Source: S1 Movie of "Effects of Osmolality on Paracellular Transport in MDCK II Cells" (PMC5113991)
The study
The authors change the salt concentration and osmolality of the solutions on the apical and basal sides of cultured MDCK II (dog kidney) epithelial sheets, and examine ion passage between cells and the cell-cell contacts.

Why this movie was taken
It is the control in a set of live recordings of a tight junction protein. A stable MDCK II clone expresses dog claudin-2, a tight junction channel protein, tagged with the fluorescent protein Venus (shown in grey; brighter means more Venus signal). The cells also keep their own claudin-2. They were grown for 6 days on the reverse side of a filter insert. In this 'apical isosmotic' condition, apical NaCl was halved and sucrose was added to keep the osmolality matched. Single panel, 60x lens, 37°C. Imaging began immediately after the solution change, with one image every 30 s for 30 min (61 frames); the printed clock, 00:00 to 00:30, therefore appears to read hours:minutes. No scale bar is visible in the frames supplied.

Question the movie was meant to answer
How does the Venus-claudin-2 signal behave over 30 min after the apical solution is replaced with an osmolality-matched one?

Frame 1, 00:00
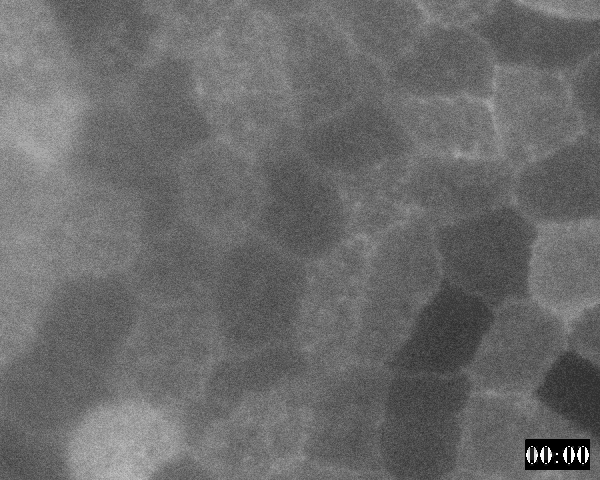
These MDCK II cells form a one-cell-thick barrier, sealed near the apex by tight junctions in which claudin strands of neighbouring cells meet across the gap. Claudin-2 is known from other work to form paracellular pores that pass small cations such as Na+, and water. Halving apical NaCl sets up a salt gradient across the sheet, while sucrose, which crosses these junctions poorly, keeps osmolality matched. Water should therefore have little osmotic reason to enter the cells or cross the sheet, so this control asks whether lower apical salt alone disturbs Venus-claudin-2 at the contacts.

At the start, the sheet is confluent, with polygonal cells packed together and no visible gaps. The cells carry very different amounts of Venus-claudin-2 despite being one clone, from nearly dark to bright, probably reflecting uneven expression; dark cells may still have their own, unlabelled claudin-2. Venus-claudin-2 marks some contacts as thin, uneven lines, clearest between moderately bright neighbours, with a few small concentrations along them. Much of the signal is diffuse over the cell bodies, which could be an intracellular pool, membrane above or below focus, or both. Contacts at the left are too defocused to judge, so their faintness does not show missing claudin-2.

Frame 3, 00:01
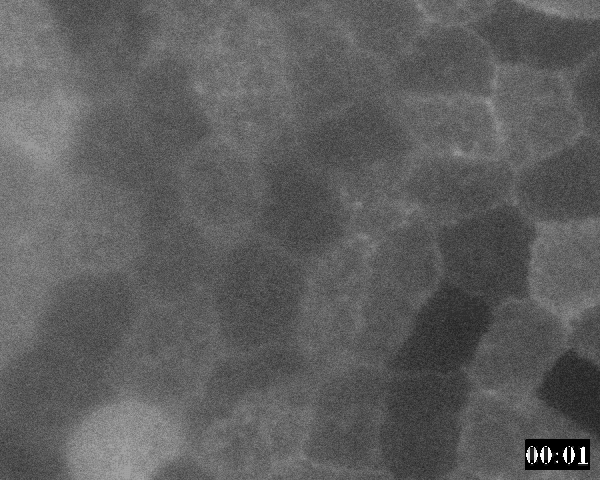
The sheet holds steady through its first minute in the low-salt, sucrose-balanced apical solution. Each cell keeps its outline and neighbours, with no swelling, rounding or gaps. Osmotic water entry usually begins to change epithelial cell volume within seconds to minutes, so this early stability fits matched osmolality, though a small change in cell height would not show in this view.

Venus-claudin-2 stays along the same contacts, including the brighter junction between the two moderately expressing cells at the upper right and the small concentration on the neighbouring border. The whole field dims slightly, but the nearly dark cells lose almost as much signal as the bright ones: about a sixth of their level against about a tenth. Bleaching would take a similar fraction from each, and loss from junctions would dim the contacts selectively, so a falling background or display offset accounts for most of it. Some contact lines also look a little softer and a few puncta near the centre a little clearer, but a slight focus shift could do this, so neither is evidence of claudin-2 being moved.

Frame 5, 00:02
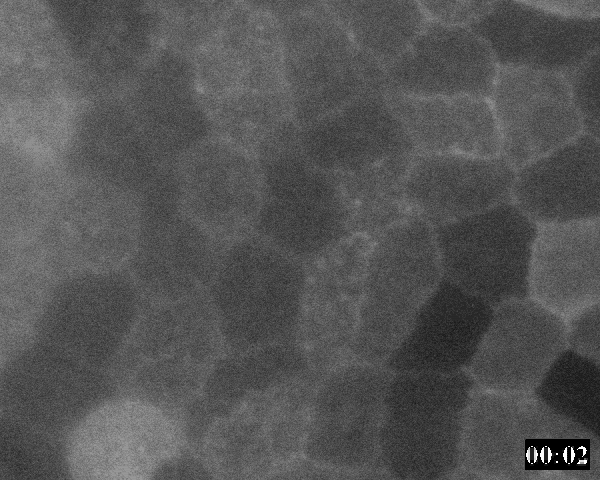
The sheet still shows no response to the lower apical salt: every cell keeps its neighbours and outline, with no swelling, shrinkage or gaps. The intact mosaic gives no hint of water being drawn into or out of the cells, as expected with sucrose replacing the lost osmolality.

Venus-claudin-2 remains at the contacts while the field dims a little further, by nearly the same amount in the nearly dark cells as in bright ones. This again fits a falling background or offset better than bleaching or removal from junctions. Borders toward the centre and left, including the winding contact between two moderately expressing central cells, now stand out better. Several separate contacts and intracellular or surface puncta sharpen together, so the focal plane has probably shifted, rather than claudin-2 being recruited to all of them within a minute.

The small concentration on the upper-right border now looks less distinct from the line around it. Claudin-2 could have spread along the strand, but the same focus change could explain this.

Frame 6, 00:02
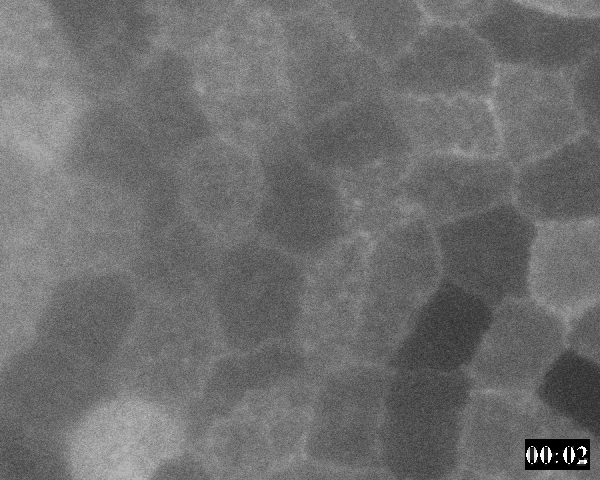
The sheet still shows no response to the lower apical salt. The cells keep the same neighbours and outlines, and Venus-claudin-2 stays on the same contacts, including the line between the moderately expressing cells at the upper right and the three-cell corner at the right edge. The junctions therefore appear to be holding both their shape and their claudin-2.

The whole field has brightened within about half a minute, with nearly dark cells rising by almost as much as bright ones and cell bodies along with contacts. New Venus-claudin-2 could not be made and become fluorescent that fast, and recruitment would brighten contacts selectively. A stronger excitation would lift bright cells in proportion, so an added background or display offset is the more likely cause.

Some puncta and borders toward the left have softened again, probably from focus drift rather than claudin-2 leaving them.

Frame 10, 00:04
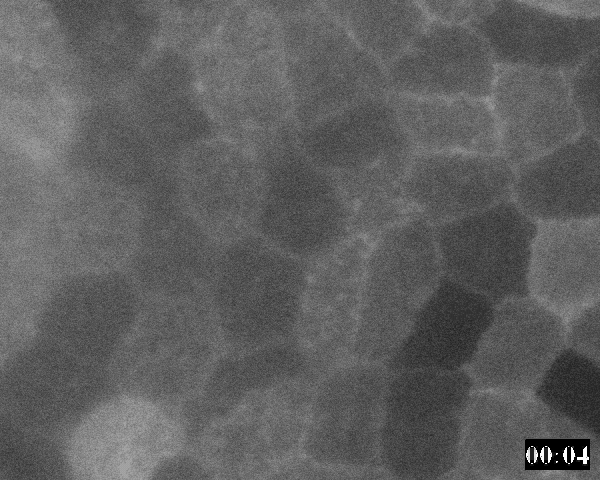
The sheet still holds together under the lower apical salt about four minutes in. The cells keep the same neighbours, with no gaps or evident swelling, so there is still no sign of a strong osmotic pull on them.

Venus-claudin-2 stays on the established contacts. The upper border of the moderately expressing cell at the upper right keeps its fine scalloping, and the scallops vary from image to image without a trend. A folded lateral membrane would look like this, and there is no sign yet that the actomyosin belt is pulling the contact straight. Puncta near the centre have faded while contacts toward the top centre can still be followed, which a slightly different focal plane could explain.

The signal falls gradually in bright and nearly dark cells alike, taking back more than half of the earlier brightening. This fits a drifting background, with some bleaching possible, better than selective loss of claudin-2 from junctions.

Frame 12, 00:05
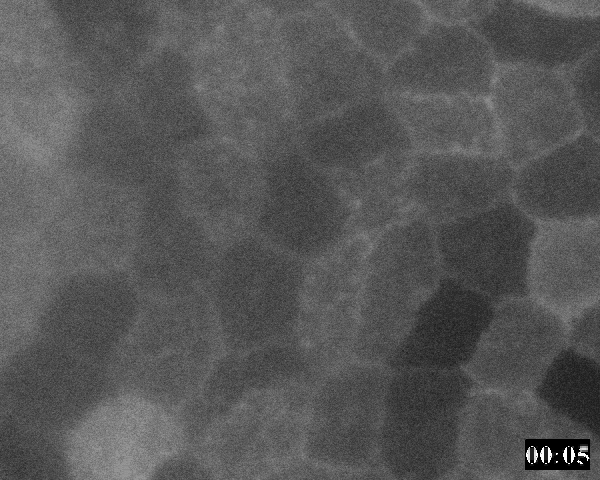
The sheet remains stable about five minutes into the low-salt, osmolality-matched challenge. Neighbouring cells keep their shared borders and corners, including those around the two nearly dark cells at the lower right, with no gaps or sustained swelling or shrinkage. A salt gradient without an osmotic imbalance therefore still has no visible effect on how the cells are packed.

Venus-claudin-2 stays on the same contacts while the signal keeps falling across cell bodies and borders together, so there is no sign of selective loss from junctions. The bright cells now lose somewhat more than the nearly dark ones, so bleaching may be adding to the drifting background.

The upper border of the moderately expressing cell at the upper right keeps its fine waviness, which still varies between images, and its lower border remains uneven. Puncta near the centre are distinct again while the three-cell corner at the right edge is softer, which fits focus shifts better than claudin-2 moving between sites.

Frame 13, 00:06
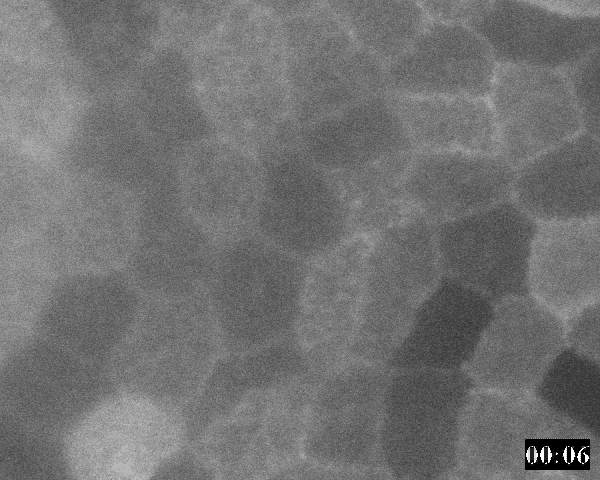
The sheet still does not visibly respond to the lower apical salt at about six minutes. The nearly dark cells at the lower right keep their angular outlines and the same corners with brighter neighbours, so neither cell volume nor junctional tension seems to have changed enough to reshape the sheet.

Venus-claudin-2 has not measurably gathered at junctions. The signal rises across the whole field, in nearly dark cells as much as in bright ones, and in cell bodies along with contacts. As with the jump near two minutes, this points to illumination, background or display scaling rather than new or relocated claudin-2. Because the brightness can reset upward, bleaching alone cannot explain the signal's course, and absolute intensity is a poor guide to claudin-2 amount here.

The better evidence is location: the upper-right borders and the three-cell corner at the right edge persist. Puncta near the centre have softened again, probably with focus.

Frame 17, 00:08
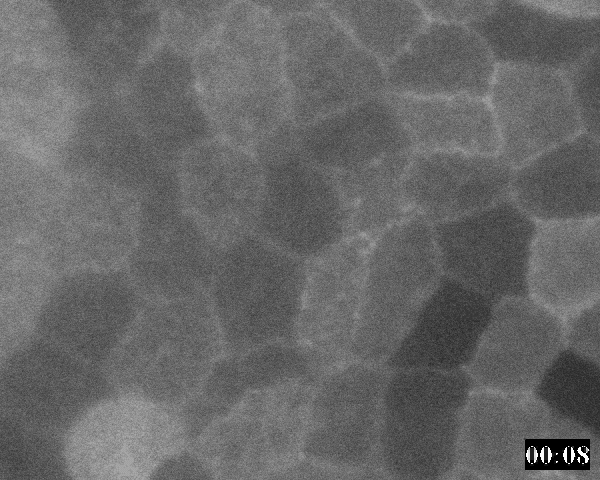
The sheet still holds its packing about eight minutes into the low-salt, osmolality-matched challenge. The cells around the two nearly dark ones at the lower right keep the same corners and contact lengths, with no progressive swelling, shrinkage or separation, so the lower apical salt has not visibly disturbed the cells' volume balance or adhesion.

Venus-claudin-2 now traces more of the contacts toward the top centre and centre as continuous lines. Contacts of unrelated cells sharpen together while cell bodies, including nearly dark ones, dim, so a focal plane closer to the junctions plus the fluctuating signal level explains this better than claudin-2 moving from cell bodies into junctions.

A small, ring-like concentration near a corner between moderately expressing central cells has become clearer and remains for over a minute. It could be a membrane fold or a vesicle beside the junction, but nothing shows it forming, entering a cell or joining the contact.

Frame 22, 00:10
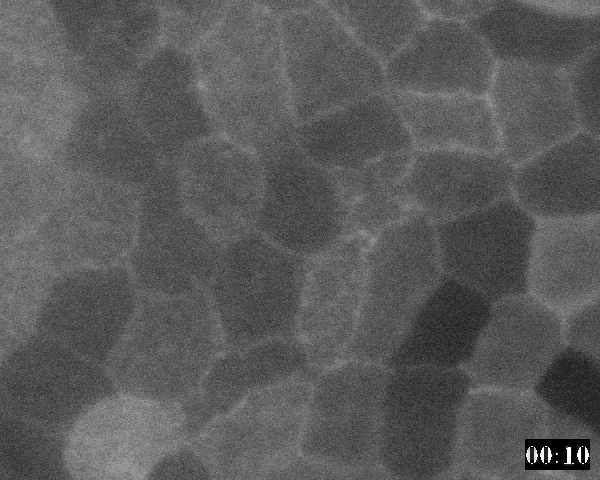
The sheet still keeps its packing about ten minutes into the low-salt, osmolality-matched challenge. No cell changes neighbours or separates, and there is no progressive swelling or shrinkage. The nearly dark central cell at the lower right keeps its angular corners and the same projected outline, as expected if little water enters it.

Venus-claudin-2 now outlines more contacts in the centre, lower centre and left, including borders that were too blurred to judge at the start. They sharpen gradually in many unrelated cells while cell bodies dim, so the focal plane has probably moved closer to their junctions. This supports the earlier caution that faint contacts there did not mean missing claudin-2, though slight recruitment cannot be excluded.

The ring-like concentration in the centre, at a corner where three cells meet, stays in place for another two minutes, which makes a persistent membrane fold or junction-associated structure more likely than a rapidly moving vesicle.

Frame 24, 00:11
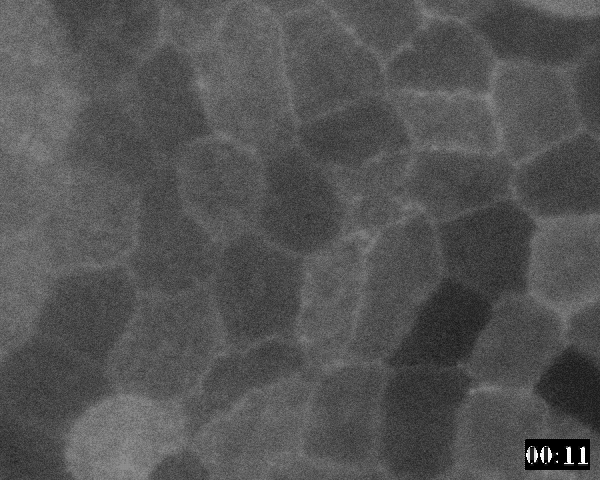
The sheet still shows no response to the lower apical salt at about eleven minutes: no cell separates, changes neighbours or steadily swells or shrinks. The nearly dark cell at the lower right keeps its angular corners, and the junctions around it are still holding.

Venus-claudin-2 stays on the established contacts, including the upper-right borders, while cell bodies dim across the field, by a similar fraction on the left and right. Bleaching or changing illumination or background fits this broad loss better than removal of claudin-2 from junctions.

The ring-like concentration in the centre stays at its three-cell corner and keeps its hollow form, although it is fainter along with the rest of the field. A lasting loop of membrane at that corner would behave this way.

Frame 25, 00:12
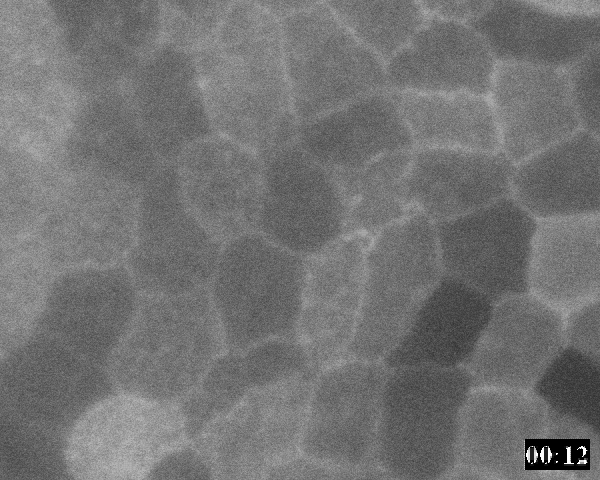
The sheet still shows no response to the lower apical salt at about twelve minutes. The nearly dark cells at the lower right keep their angular corners and shared borders, so neither a volume change nor a loss of adhesion is reshaping the packing.

Venus-claudin-2 stays on the same contacts while signal rises across the whole field, as it did near two and six minutes. The nearly dark cells rise roughly as much as their brighter neighbours. Cells with so little Venus-claudin-2 should gain little if only its excitation were stronger, so added background or a display offset is the likelier cause. The rise more than reverses the preceding dimming, so bleaching cannot account for all of that loss.

The ring-like concentration in the centre stands out more brightly at the same corner, and the borders of the cell below and to its left are crisper, as a persistent structure would look when focus improves slightly.

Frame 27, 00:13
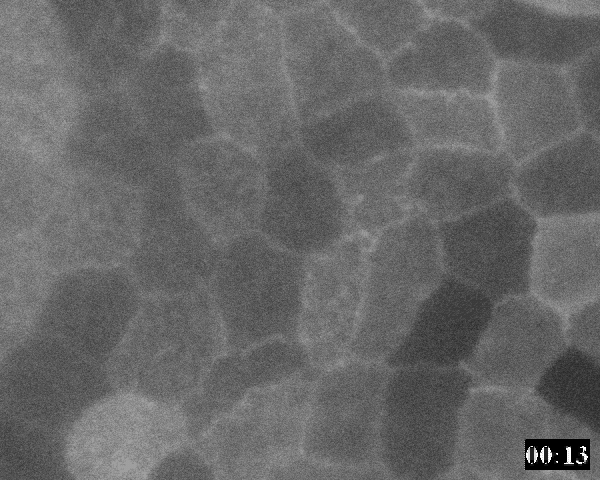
The sheet still shows no response to the lower apical salt at about thirteen minutes. The two nearly dark cells at the lower right keep their angular corners and neighbours, and the contacts around them neither lengthen nor open, so cell volume and adhesion appear to be holding.

Venus-claudin-2 stays on the upper-right borders, the three-cell corner at the right edge and the short bright contact that two moderately expressing cells share in the gap between the nearly dark ones. The signal falls in nearly dark and brighter cells alike, taking back about a third of the last rise, which again fits a shifting background better than claudin-2 turnover, with some bleaching possible.

The lower contact of the darker cell left of centre softens briefly, while a border near the top left becomes clearer and the right-hand contacts stay sharp. A slightly uneven or tilted sheet moving through focus could do this; local claudin-2 loss is less likely, because the cells stay joined. The ring-like concentration remains hollow at its corner.

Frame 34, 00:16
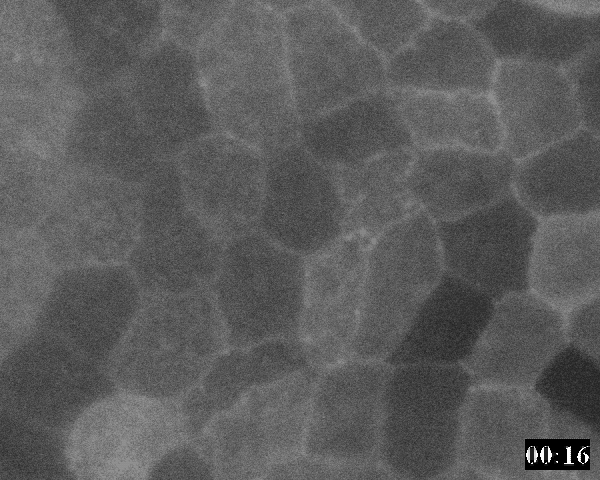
The sheet still shows no response to the lower apical salt just past the halfway point. The cells keep their neighbours and angular corners, including around the nearly dark ones at the lower right, with no gaps or marked swelling or shrinkage. Cell volume and adhesion therefore seem to be holding beyond the first minutes, when a passive osmotic response would be expected.

Venus-claudin-2 stays on the established contacts. Borders around the dark cells at the left become somewhat clearer, while the upper border of the moderately expressing cell at the upper right softens. This opposite change supports a tilted sheet moving through focus and makes local claudin-2 loss at the left still less likely. The ring-like concentration is still hollow at the same corner, as a persistent membrane fold would be.

Signal falls unevenly across the field, in cell bodies and contacts together. Bleaching may contribute alongside the fluctuating background, but junctions show no selective loss.

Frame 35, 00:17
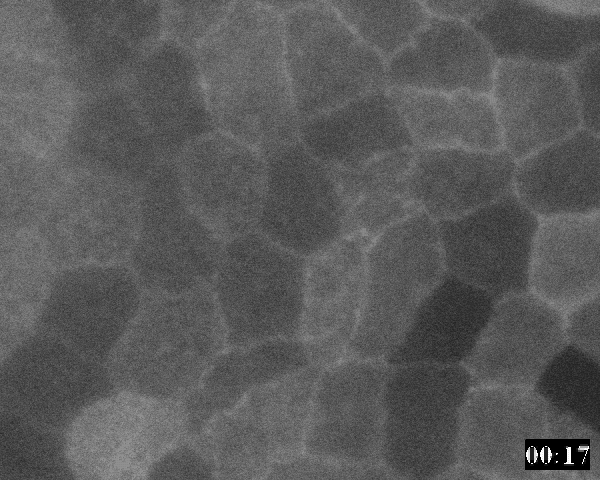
The sheet still does not visibly respond to the lower apical salt at about seventeen minutes. The nearly dark cells at the lower right keep the same angular corners and contact lengths, and their neighbours neither pull away nor bulge into them, so cell volume and adhesion appear to be holding with osmolality matched.

Venus-claudin-2 stays on the established contacts, including the three-cell corner at the right edge and the short border between two moderately expressing cells at the lower right. The upper border of the moderately expressing cell at the upper right shows its fine scalloping more clearly after softening, so the folds had not been pulled out by a lasting rise in junctional tension.

The ring-like concentration in the centre looks more like an open loop in this image, with its darker middle still traceable at the same corner, while small puncta at the far left fade. Focus probably explains both, although slight movement of membrane or vesicles cannot be excluded.

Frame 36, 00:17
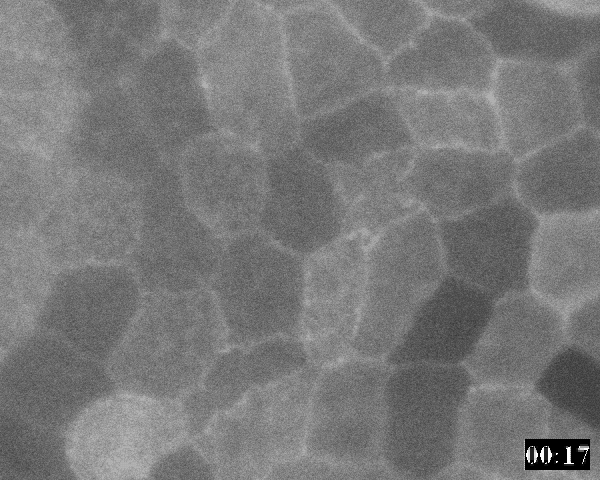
The sheet still shows no response to the lower apical salt. Within the half minute or so between these images, the nearly dark cells at the lower right keep the same angular corners, and the short contact that two moderately expressing cells share between them keeps its length, so neither cell volume nor adhesion has visibly shifted.

Venus-claudin-2 stays on the same contacts while signal rises across the field, in nearly dark cells almost as much as bright ones. This repeats the earlier upward jumps and again fits a change in background or display offset, since neither synthesis nor recruitment to junctions would raise cell bodies and contacts together this quickly.

The upper border of the moderately expressing cell at the upper right still carries its fine waviness, only slightly less distinct against the brighter field. Its image-to-image variation probably reflects focus passing through slightly folded lateral membrane, or brief membrane fluctuation, rather than a change in junctional tension. The central concentration remains at its corner.

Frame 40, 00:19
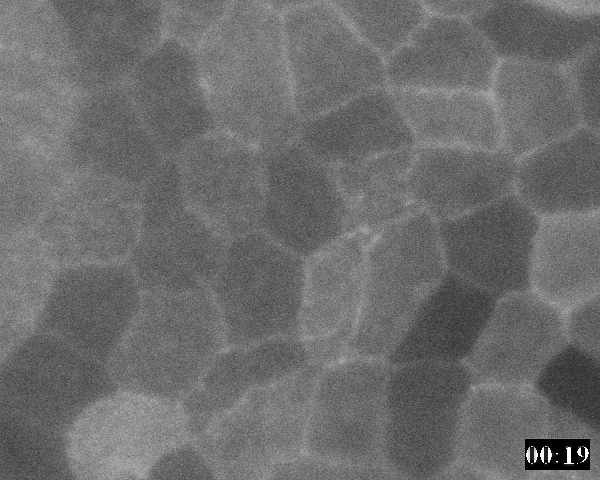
The sheet still does not visibly respond to the lower apical salt at about nineteen minutes. The nearly dark cells at the lower right keep their angular corners, and the bright short contact between their moderately expressing neighbours keeps its length, so cell volume and adhesion still appear to be holding.

Venus-claudin-2 stays on the established contacts, including the three-cell corner at the right edge, while signal falls in nearly dark and brighter cells alike. So far this takes back only about two fifths of the last rise, and it fits a drifting background, perhaps with some bleaching, better than removal from junctions.

The narrow, moderately expressing cell in the centre now has a smoother outline and fewer puncta over its body, while borders of darker cells toward the left become clearer. A different section height through a tilted sheet probably explains both, although puncta could be vesicles that moved. Signal persists at the corner above this cell, supporting a lasting membrane structure there.

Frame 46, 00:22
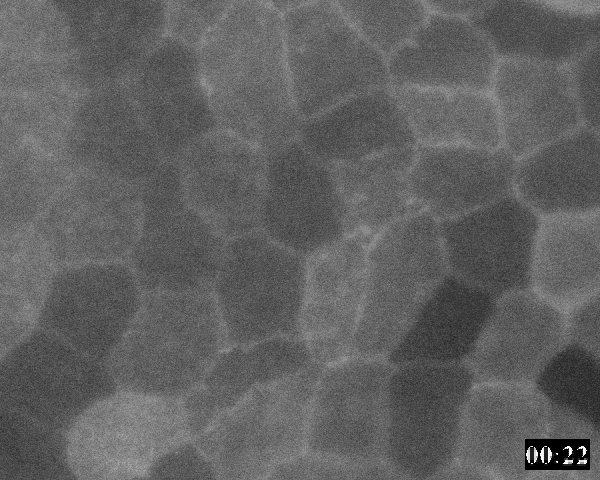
The sheet still shows no clear response to the lower apical salt at about twenty-two minutes. The nearly dark cells at the lower right keep their angular corners and neighbours, with no gaps or swelling. Their outlines have narrowed slowly by a few percent since the start, which a changing section height or blur could produce, so the cells appear to be maintaining volume and adhesion.

Venus-claudin-2 stays on the same contacts, including the short bright border at the lower right and the three-cell corner at the right edge. The signal declines gradually in cell bodies and borders, including the nearly dark cells, so bleaching and a drifting background explain it better than selective removal from junctions.

The narrow, moderately expressing central cell is mottled again and its outline less crisp, reversing its earlier smoothing, as a changing section height would do. The concentration at its upper corner is fainter but still in place. The upper-right border still shows slight scallops, but since about eighteen minutes it has been smoother on average than at the start, while the edges of nearby cells also become softer, so blur is the first explanation to consider.

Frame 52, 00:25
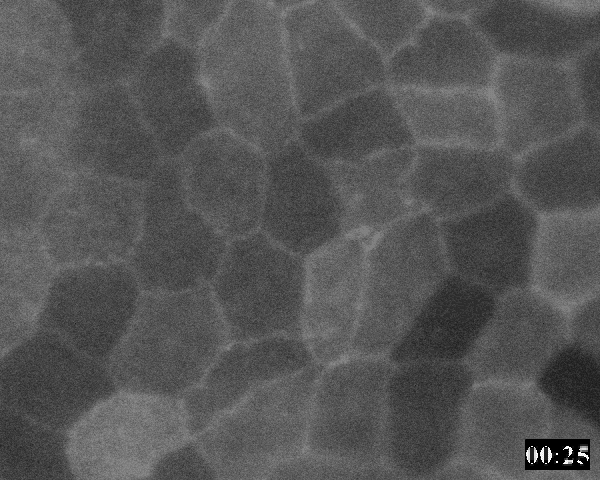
The sheet still shows no clear response to the lower apical salt at about twenty-five minutes. The nearly dark cells at the lower right keep their angular corners and neighbours, so the cells appear to be holding adhesion, and volume as far as it can be judged from their outlines, well beyond the time when an osmotic response should have begun.

Venus-claudin-2 now draws nearly continuous outlines around cells left of centre and toward the far left, including contacts between dark cells that were barely visible before. The boundaries between bright and dark cell bodies sharpen in the same region, which recruitment to junctions would not cause, so a focal plane nearer these cells' junctions explains the outlines better than new junction assembly; slight recruitment cannot be ruled out. It also shows that poorly expressing cells share labelled contacts, although either neighbour could supply the Venus-claudin-2.

The central concentration persists at its corner. The upper-right border is smooth, as it has mostly been since about eighteen minutes, while cell edges on that side have become softer. The focal plane leaving the right as it reaches the left explains this without a rise in junctional tension.

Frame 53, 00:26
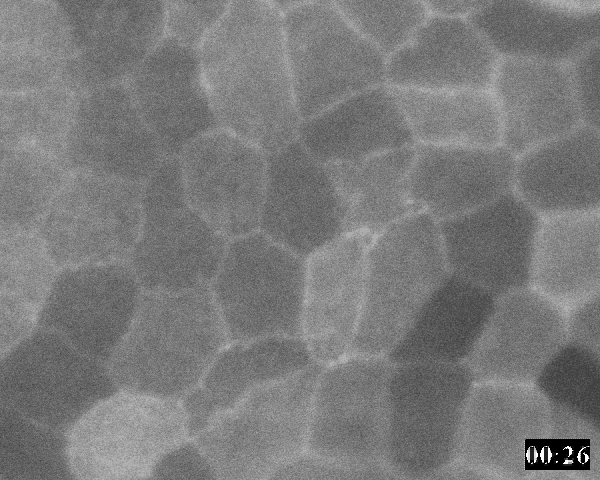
The sheet still shows no clear response to the lower apical salt at about twenty-six minutes. The nearly dark cells at the lower right keep their angular corners and neighbours, with no gaps or sudden change in outline, so volume and adhesion appear to be holding.

Venus-claudin-2 stays on the same contacts while signal rises across the whole field. The nearly dark cells gain almost as much as brighter ones, again pointing to added background or a display offset rather than synthesis or recruitment. Part of the preceding dimming was therefore not bleaching.

The long diagonal contact below the elongated dark cell at the lower centre keeps its usual unevenness, and the small lobe at that cell's lower left end is still set apart by a notch, as it was before the jump. The lobe is therefore a standing feature of the outline, perhaps a fold or a small neighbouring cell, and not something newly formed. The central concentration remains at its corner, with its curved form slightly clearer.

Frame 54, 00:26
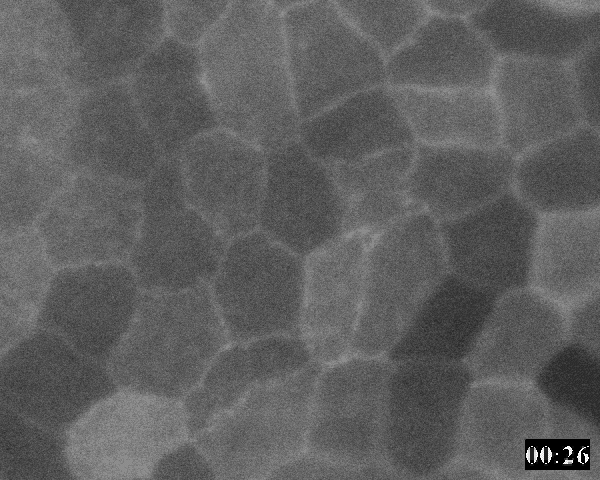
The sheet still shows no clear response to the lower apical salt. Within half a minute or so, the nearly dark cells at the lower right keep the same corners and contact lengths, so cell volume and adhesion appear unchanged.

Venus-claudin-2 stays on the same contacts while signal drops across the field, in nearly dark cells almost as much as bright ones, taking back about three quarters of the last rise. A fall this quick and this general fits a shifting background or display offset better than bleaching or removal from junctions.

The small lobe at the lower left end of the elongated dark cell keeps its notch, although the line across its neck is fainter, and the diagonal contact beneath it is still uneven, so neither shows remodelling. Puncta along borders near the centre are fainter, but the concentration at the central corner remains, so there is no clear sign that claudin-2 has moved.

